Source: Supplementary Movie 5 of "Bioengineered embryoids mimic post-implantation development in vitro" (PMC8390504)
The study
The authors grow mouse embryonic stem cells (ESCs) into epiblast-like (EPI) aggregates in hydrogel microwells, with or without 3% Matrigel to make them epithelial. They join each one to a trophoblast stem cell (TSC) aggregate and test how aggregate size, epithelial architecture and signalling affect the resulting "EpiTS embryoid".

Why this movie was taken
It follows an epithelialized embryoid (100 ESC/100 TSC seeding condition), as counterpart to a non-epithelialized one in another movie. Aggregates were paired at 72–75 h in low-attachment U-bottom wells, in N2B27 medium without added growth factors. Single panel: brightfield (grey), T/Bra:mCherry reporter of Brachyury expression (red), GFP-labelled TSCs (green); the unlabelled grey part of the body is the EPI compartment. The ESC line also carries Sox1:GFP, but the legend assigns green only to TSCs. Frames every 2 h; the printed clock runs from 123 to 189 h of culture, although the legend says until 160 h. Scale bar 200 µm.

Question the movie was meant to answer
How do the shape and size of the two compartments and the T/Bra signal change over time, if at all?

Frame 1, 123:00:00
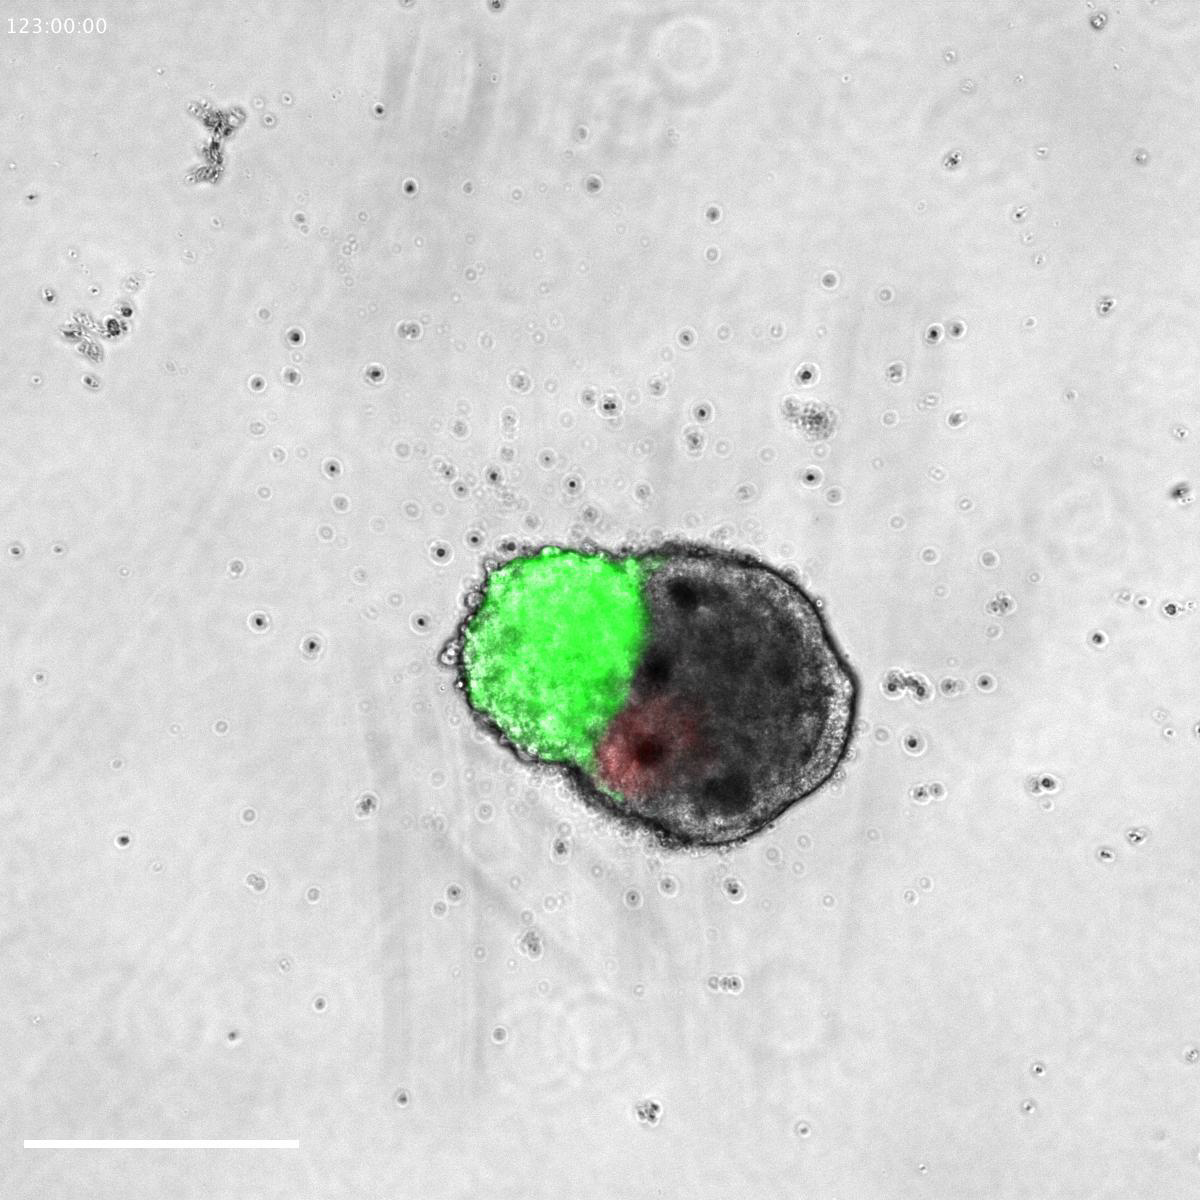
The embryoid pairs two stem-cell populations that meet in the early post-implantation mouse embryo: an epithelialized epiblast-like (EPI) compartment, which can form the germ layers, and GFP-labelled TSCs standing in for extraembryonic ectoderm. In the embryo, BMP4 from the extraembryonic ectoderm induces Wnt3 and, with Nodal, switches on Brachyury (T/Bra) in the proximal posterior epiblast, where the primitive streak begins; inhibitors from the anterior visceral endoderm keep it to one side. This embryoid has no added visceral endoderm or growth factors, so the movie tests how far contact between the two tissues, plus epithelial architecture, can pattern and shape the EPI.

About 50 h after pairing, the tissues have joined into one body roughly 300 µm long but remain sorted, with a sharp boundary and a shallow waist; only thin GFP tongues taper onto the EPI at the two corners of the border. The EPI is already the larger part, and its smooth, continuous rim at the far end fits an epithelial wall, although its dark interior hides any lumen. Symmetry has already broken: T/Bra reporter is weak and confined to one patch of EPI against the TSC border, toward one flank, while the far EPI is negative. That position suggests a local TSC-derived cue, probably BMP/Wnt, but one image cannot show that the TSCs caused it.

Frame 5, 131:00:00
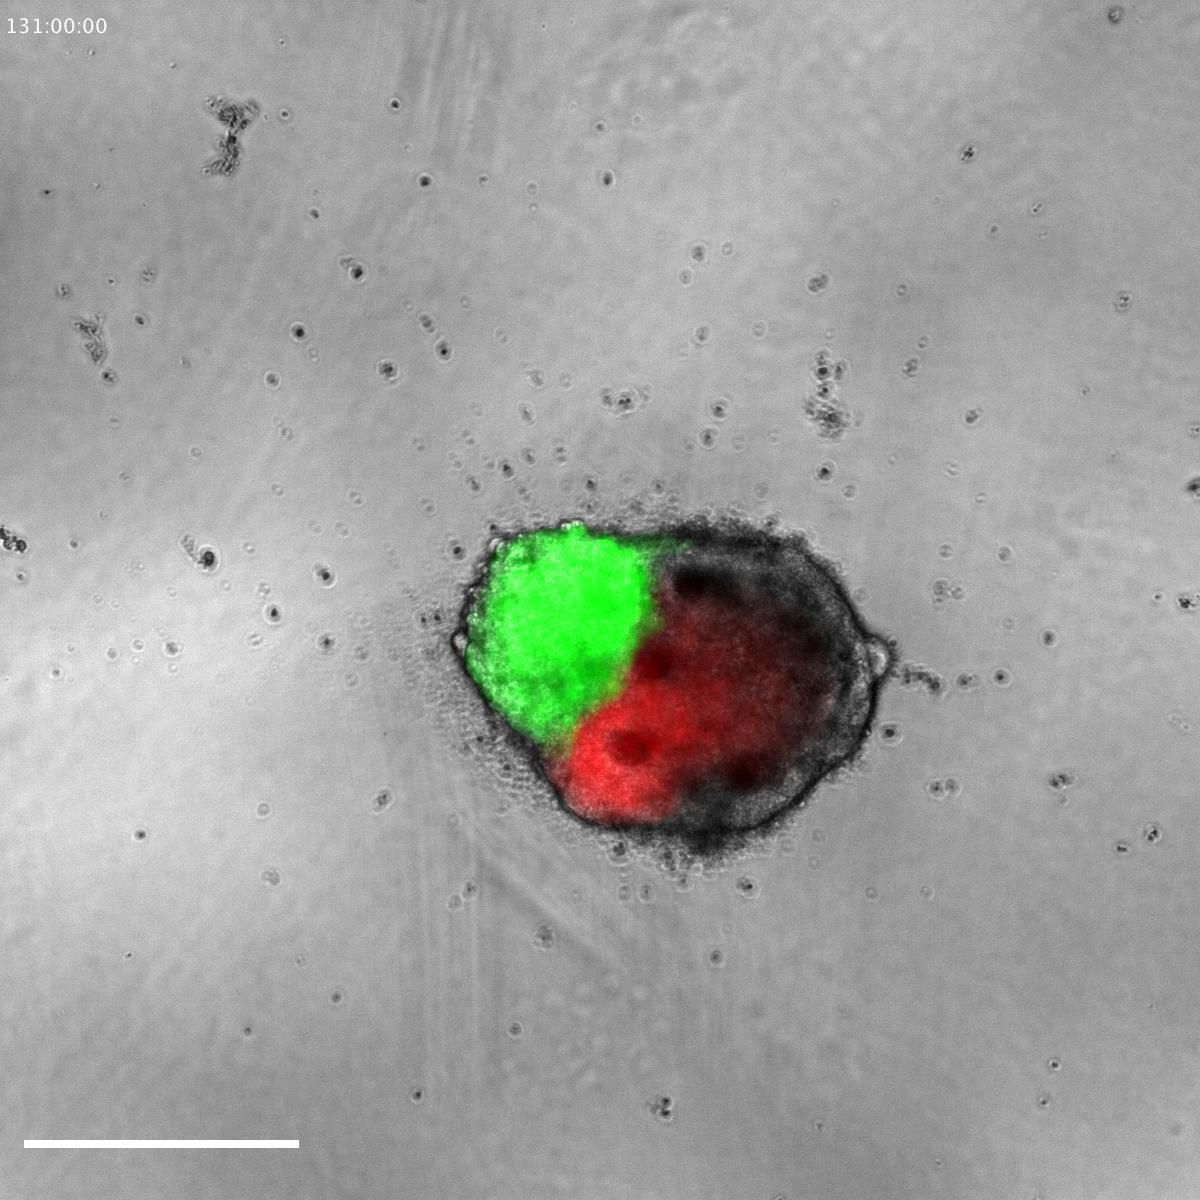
The EPI is amplifying and extending its T/Bra domain. Over 8 h the reporter brightens steadily in the original patch, then appears along more of the TSC border and through much of the EPI interior, fading with distance from the patch. The outer far wall stays largely negative, so the tissue remains polarized.

Dense spots within the EPI barely shift while signal rises around them, arguing against bulk tissue flow. Its edge advances roughly 10 µm/h, which could reflect cell-to-cell spread of induction, probably through Wnt/Nodal feedback, or T/Bra-positive cells leaving the patch and migrating inward, as nascent mesoderm does in the embryo. Single cells cannot be followed here, and out-of-focus signal blurs the depth. Stable mCherry also accumulates, so reporter gain may lag the gene's own activity.

Shape changes less: the T/Bra-high corner bulges along the TSC flank, filling the waist, while the TSCs stay sorted and scarcely grow. A small bleb forms at the far EPI wall, possibly extruded cells.

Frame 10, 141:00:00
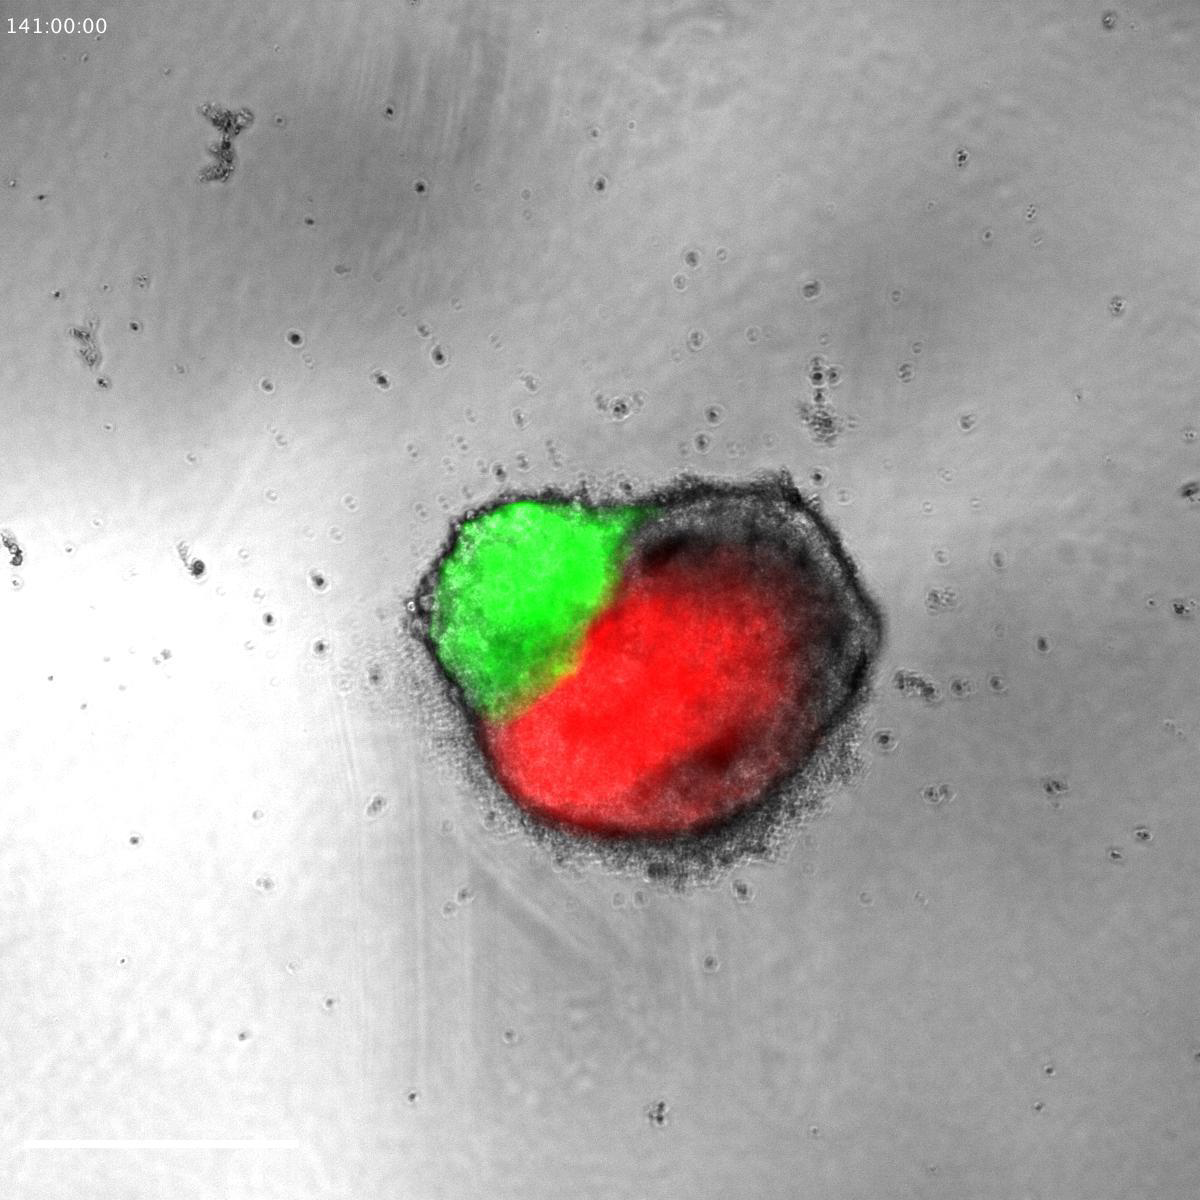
The EPI has moved from spreading T/Bra to consolidating it. Reporter rises throughout the existing domain until the original patch no longer stands out, and it now fills the TSC-facing EPI and one flank. The half-maximum edge moves only about 15 µm farther from the TSC border in 10 h, while the EPI itself deepens by nearly 30 µm. Faint reporter does creep on, to about 30 µm from the far wall and into the rim of the T/Bra-high side, but the far wall and opposite flank stay weak or negative. Sustained Wnt/Nodal feedback and stable mCherry could both produce this rise; near-saturated signal hides any remaining gradient. The slowed front suggests that the far cells lie beyond the inducing signal, secrete inhibitors or have lost competence, but this movie cannot distinguish these.

The EPI also enlarges, most visibly where the T/Bra-high flank rounds out alongside the TSCs, with some widening of the negative flank. Proliferation probably contributes, perhaps with mesoderm-like cells accumulating. A skirt of loose granular cells builds up outside the EPI wall, probably shed. The TSCs do not visibly expand, and their border stays sharp; its thin strip of overlapping signals may be tissues stacked in depth rather than mixing.

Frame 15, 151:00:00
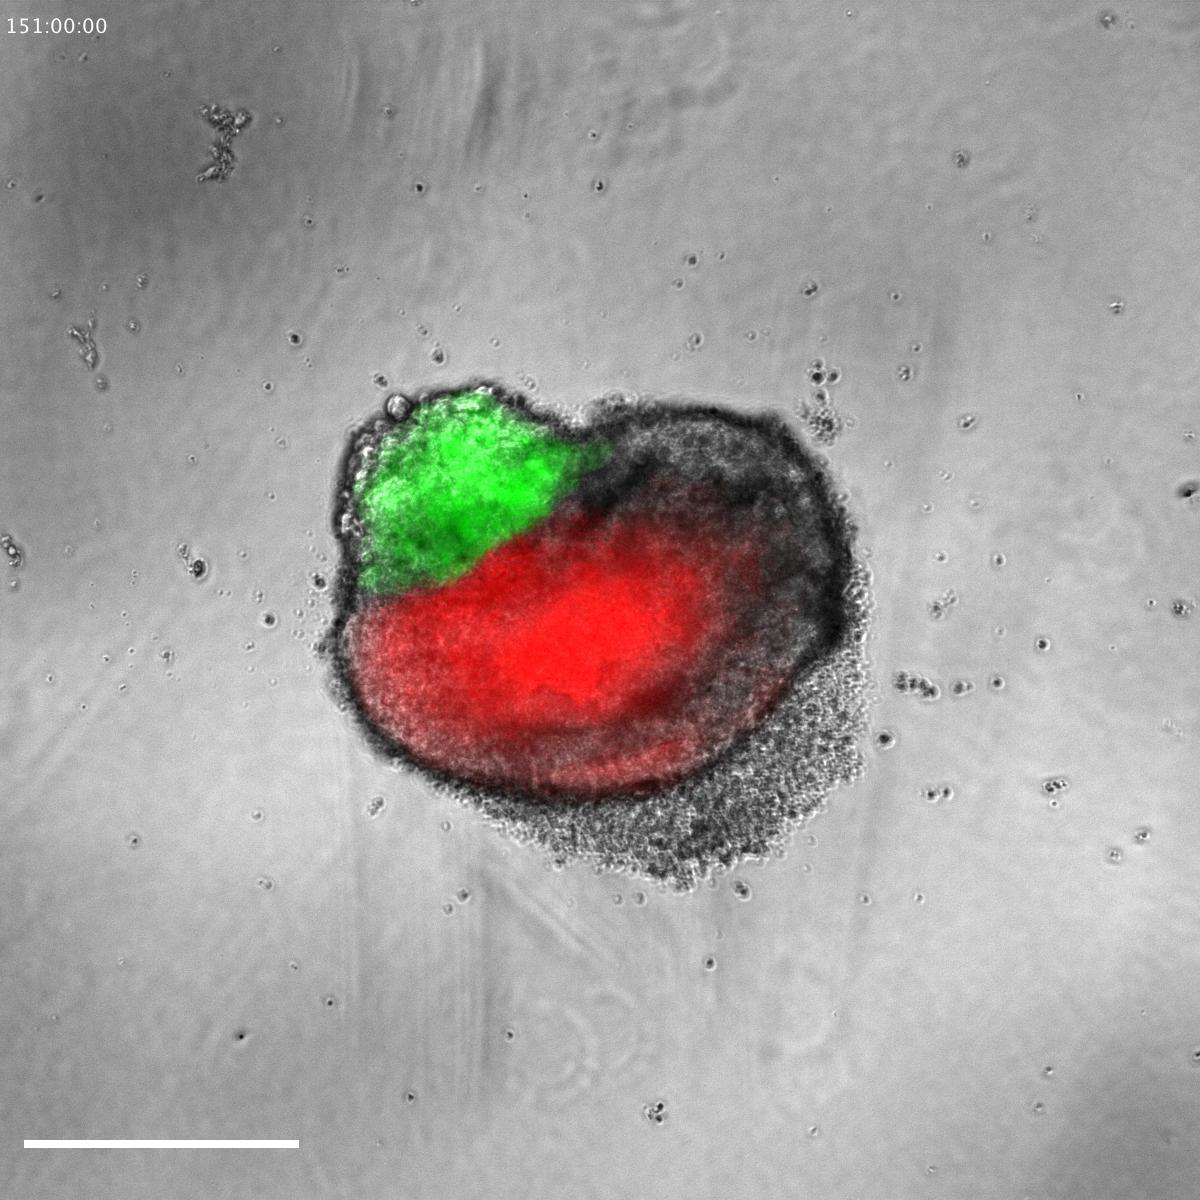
The EPI takes T/Bra reporter to its peak and then begins to lose it. Summed signal keeps rising past 141 h and levels off at 147–149 h. The rounded flank beside the TSCs and the TSC border then dim together, losing roughly a third to a half of their brightness by 151 h, while the inner core stays near saturation. A weaker band persists in the wall opposite the TSCs and starts to separate from the core as the reporter between them falls. In the embryo, T is downregulated as cells leave the streak [PMC7473639]. Similar downregulation here, with growth diluting residual mCherry, would fit. Redistribution of positive cells inward is also possible. TSC GFP dims too and its area shrinks by about 15%, so focus or rotation may contribute, and the saturated core could hide some decline there.

The body lengthens from about 340 to 380 µm, mostly through the EPI. Both EPI flanks bulge, with the T/Bra-negative side rounding up and deepening the notch beside the TSCs, which stay sorted and do not grow. The whole embryoid turns and moves off a granular heap whose outer edge stays put, so this is probably settled shed cells, not outgrowth.

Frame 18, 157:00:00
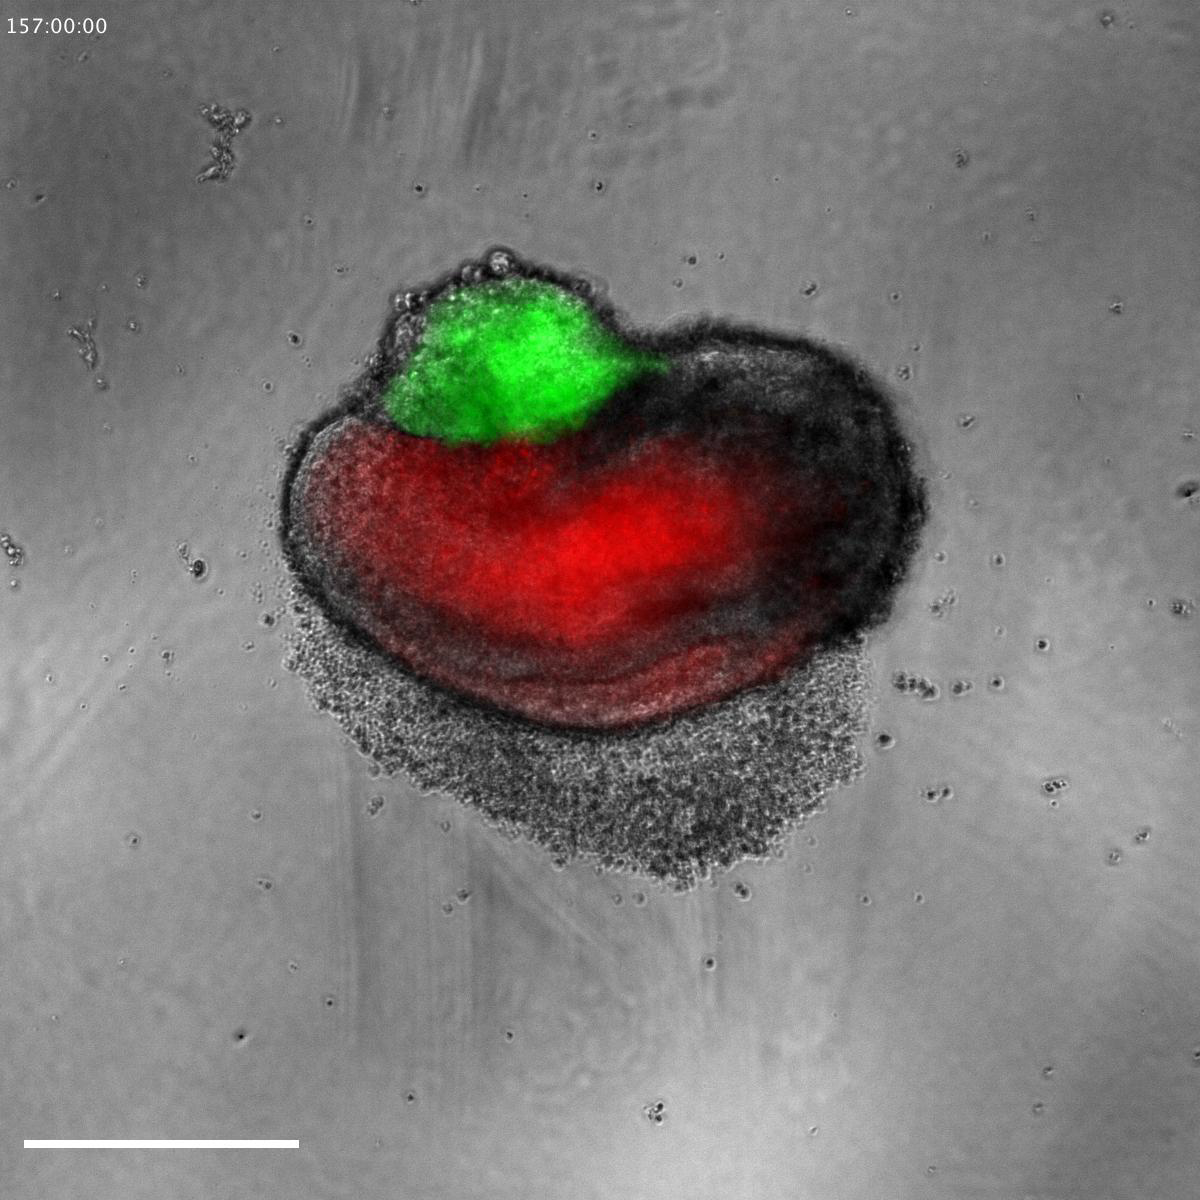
The EPI is lengthening faster while T/Bra reporter keeps falling. The body grows from about 380 to 465 µm, with the largest gain in the last 2 h. Because the EPI extends in both directions alongside the TSCs, the flank that was strongly T/Bra-positive and is now fading juts past them as a shoulder. No clear narrowing accompanies this, so convergent extension alone is a poor explanation. Proliferation, cell rearrangement or internal swelling may contribute, and turning or flattening could exaggerate the gain.

T/Bra dims first in that flank and along the TSC border, then in the core, which is no longer uniformly saturated. This favors downregulation and dilution over inward gathering of positive cells. Unlike in elongating gastruloids, where T/Bra lies toward the one end that leads elongation [PMC5702072], the remaining signal is central. The weak band in the wall opposite the TSCs also dims, by roughly a third, yet stands out more as the tissue between it and the core fades beside a curved seam; it looks like a remnant of the broad domain, in a possibly separating mesoderm- or endoderm-like layer or a fold.

The TSCs remain a compact, sorted cap without growth; their GFP dips and partly recovers, probably with focus or turning.

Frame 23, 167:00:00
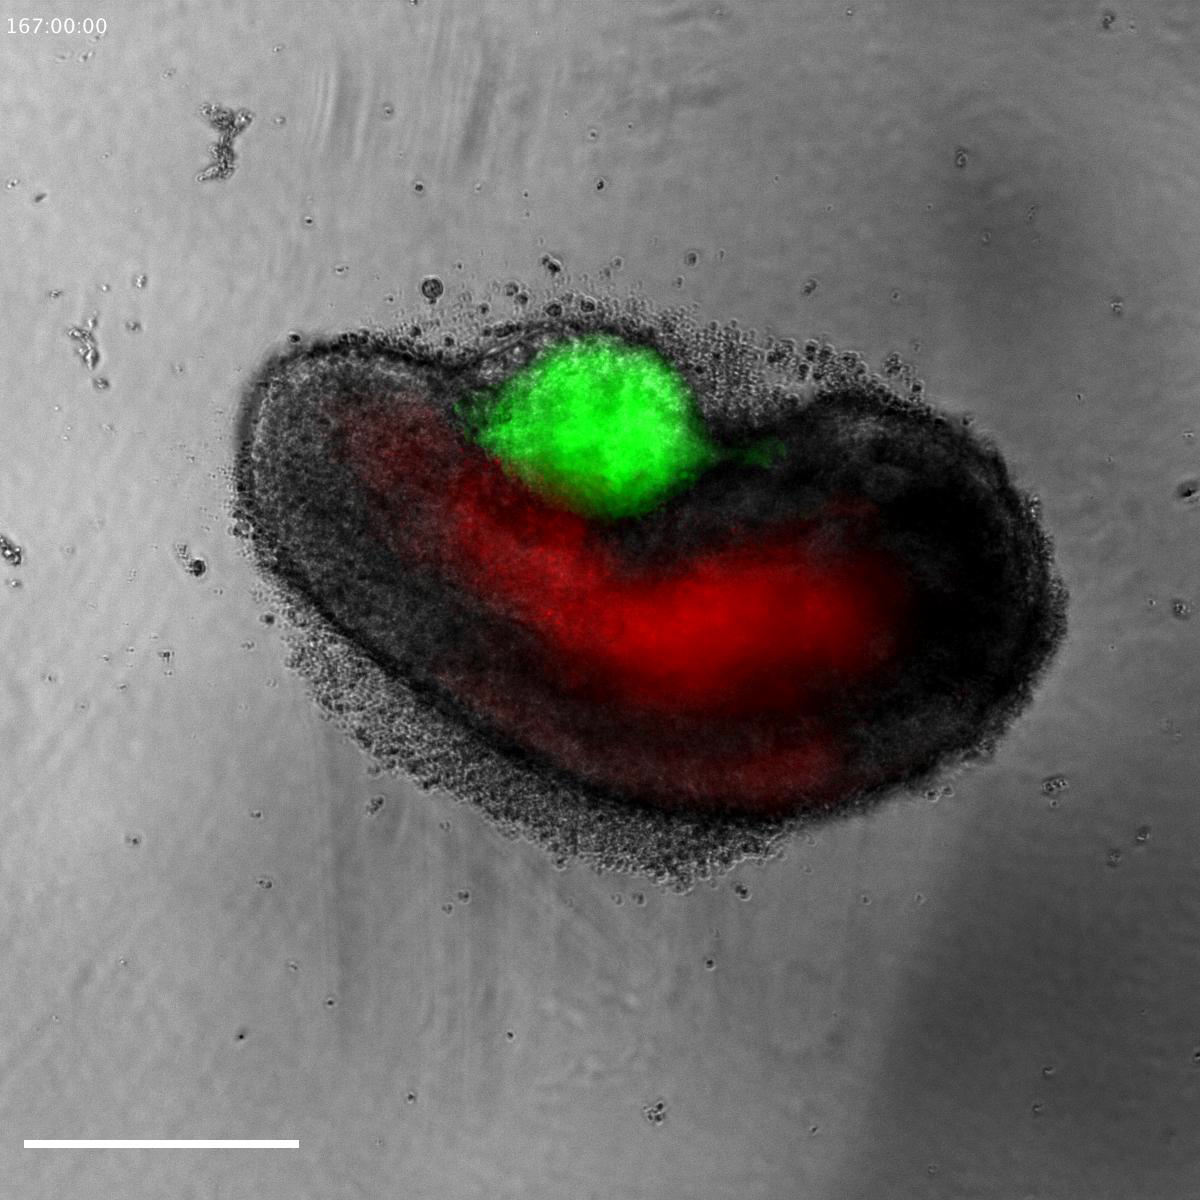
The EPI keeps elongating in both directions past the TSCs, while T/Bra withdraws into an axial stripe. The body lengthens from about 465 to over 600 µm, steadily at first and more slowly after 165 h. EPI depth opposite the TSCs stays near 200 µm, so added tissue or volume, probably from proliferation with some internal swelling, must contribute; directed rearrangement could orient it.

T/Bra reporter fades from the lobe beside the TSCs, which was once strongly positive, and from the opposite wall band. The remaining stripe gets thinner but longer, following the body's bend. This fits continued downregulation at its sides plus stretching with the tissue. Both advancing tips are weak or negative, so growth is not led by a T/Bra-positive tip. An axial mesoderm-like identity is possible, but T/Bra alone cannot show it.

The TSC mass rounds up without clear growth and sinks into the saddle between the EPI lobes, still joined at one corner to the faint GFP strand seen there since the start. As the embryoid swings away from the notch side, it uncovers a loose granular layer where its larger lobe had lain, probably debris settled underneath rather than new shedding.

